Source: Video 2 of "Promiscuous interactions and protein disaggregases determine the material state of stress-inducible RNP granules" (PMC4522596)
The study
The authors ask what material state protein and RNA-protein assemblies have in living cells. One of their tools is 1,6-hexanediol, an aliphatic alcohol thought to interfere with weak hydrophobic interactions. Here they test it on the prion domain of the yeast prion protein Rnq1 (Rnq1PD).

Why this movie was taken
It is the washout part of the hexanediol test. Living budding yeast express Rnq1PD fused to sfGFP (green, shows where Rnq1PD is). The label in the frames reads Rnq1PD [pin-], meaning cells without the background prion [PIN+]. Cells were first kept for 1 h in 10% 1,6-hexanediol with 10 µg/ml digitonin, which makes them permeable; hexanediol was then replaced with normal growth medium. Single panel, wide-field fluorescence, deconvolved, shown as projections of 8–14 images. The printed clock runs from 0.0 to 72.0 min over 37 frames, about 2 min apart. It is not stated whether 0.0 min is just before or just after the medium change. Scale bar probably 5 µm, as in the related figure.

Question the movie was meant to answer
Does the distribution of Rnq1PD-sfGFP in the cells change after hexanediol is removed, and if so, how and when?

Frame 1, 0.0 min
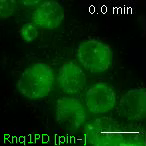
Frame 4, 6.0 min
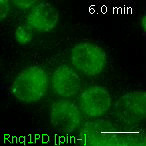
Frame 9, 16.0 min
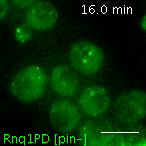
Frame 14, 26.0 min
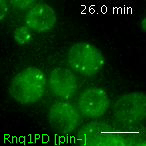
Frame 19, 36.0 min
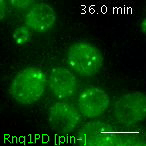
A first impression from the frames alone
The dispersed pool may fall in the smallest cell as it gains one dominant focus, unlike in the other cells. Seen: at 0-16 min the small cell is filled with haze about as bright as its neighbours'. From about 58 to 72 min it is a dim ring or patch beside one very bright focus, while haze in the central-group cells stays the same or brightens. Established: in simple phase separation, protein above a saturation level goes into assemblies and the pool settles near that level, whereas an amyloid-like or solid sink can draw it lower. Inference: this cell may run as a nearly closed system in which a large focus draws down a small volume, while larger cells refill their pool by synthesis or start further from their limit. This would qualify the notes' general statement that growth of foci does not deplete the pool. It is a visual estimate, and a small cell drifting in depth or deconvolution darkening around a bright spot could imitate it.

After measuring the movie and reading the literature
Tiny cell's background glow fails to rise
While one bright protein clump grows in the smallest yeast cell, its scattered glow stays about level or dips by too little to be sure of, whereas the glow of its five measured neighbours rises, and one cell cannot show that its supply was used up.

The first reader thought that in the smallest cell the dispersed haze is used up as one focus takes over. The tests do not establish a fall. In this cell haze drops 4-8% between the first and last nine frames, or 12% with masks matched in direction, but it does not decline steadily: it first rises, then drops. Between 10 and 14 of 37 circular shifts of the series give as large a drop, and haze does not track focus brightness frame by frame; the correlation I reported before was built in by the subtraction. A dark vacuole alone moves early haze between 62 and 87, depending on where one looks; the late value is 60. The cell is also not left dim, being close to two central cells.

What stands is a contrast. One focus does come to dominate from 58 min, with about threefold excess light. Haze in this one cell ends no higher than it began, while it rises in 5 of 5 other cells (x1.12-1.28) and in 40 of 40 small-cell-sized patches in them. A fixed-threshold mask gives smaller rises, one cell being level, and patches in two cells include glow from their own foci. A sham focus adds glow rather than darkness, so simple glow would hide a fall, but deconvolution artefacts cannot be imitated this way.

The cause is untested. Ordinary condensation could hold the pool level here while synthesis from the GPD plasmid raises it elsewhere. Vacuole position and chance fluctuation remain nearly as likely. Cell size shows no trend across six cells, and two cells with larger foci did not lose haze. No result calls for a solid sink. Frames are maximum projections of deconvolved stacks, and the focus nears saturation, so protein cannot be budgeted.

The experiment is filmed once for this protein. Video 1, its reverse, is indecisive because focus-free cells brighten too. Figure 1E shows foci with remaining haze after washout; the passages I read report re-formation only. The nearest paper, on Ede1 in yeast (PMC9064294), shows a pool held constant by condensates. What is left here is a possible single-cell example. It needs raw stacks of many small daughters with synthesis blocked.

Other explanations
1. Vacuole or geometry, with ordinary fluctuation (about 38%). For: direction alone moves early haze over 62-87; 10-14 of 37 circular shifts give as large a drop. Against: matched masks still give -12%, and it does not explain the neighbours' rise.

2. Deconvolution darkening, or early unresolved grains counted as haze (about 10%). For: processing; stricter removal of bright pixels shrinks the drop from 4.4 to 1.9 units. Against: a sham focus adds glow, though a sham cannot imitate deconvolution.

3. Neighbours' rise partly glow from their own foci. True of 'top' and 'left' patches; UL and low, with few or small foci, also rise. It lessens the contrast but does not remove it.

4. Drift or focus loss (about 3%): edge width 3.4 to 4.2 px vs 3.4 to 3.9 px in its neighbour, noisy; position steady.

5. Solid sink, or a small closed volume drawn below saturation (about 4%). No saturation level or exchange measured. Size: haze change against cell radius in 6 cells gives rho 0.12 (p=0.83), and -0.56 (p=0.32) in the 5 larger, so no size trend. [pin-] Rnq1PD is SDS-soluble, ThT-negative, hexanediol-sensitive in the paper.

Display change or bleaching: unlikely, since neighbours brighten in the same frames over a steady black level.

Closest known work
Nearest, PMC9064294 (opened): in yeast the cytosolic level of Ede1 is held constant by hexanediol-sensitive condensates as total rises. Same: condensates and diffuse pool in yeast. Differs: another protein, no washout, no small-cell comparison. Left as new: only a single-cell example with Rnq1PD during re-formation, where haze stays level in one small cell and rises in five others.
PMC9246132 (opened): theory; growing structures deplete a limited pool and scale with cell volume. No Rnq1 data.
PMC8289413 (opened): modelling; free pool clamped for one component, not for mixtures.
PMC10023653 (opened): TDP-43 assemblies deplete free nuclear TDP-43 in human cells; mutant trapping.
PMC11736011 (opened): Sup35 prion-domain condensates in [pin-] yeast, hexanediol-soluble; no pool measurement in the passages read.

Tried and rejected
Whole-disc median: no fall, contaminated by glow. Fixed-threshold masks: unequal between frames and give smaller rises in neighbours. Frame-based Mann-Whitney and the -0.56 correlation: withdrawn after circular shifts and a decoupled correlation. Size trend over 6 cells: none. Mass balance: not usable with maximum projection and saturation. Edge-width focus test: too noisy to be more than a weak check. Video 1 as mirror: focus-free cells change too. Cell 'mid' left out of the final comparison (its background ring holds neighbours' light, and its disc slid onto 'left' late); in a check its haze went x1.06 or 1.03.

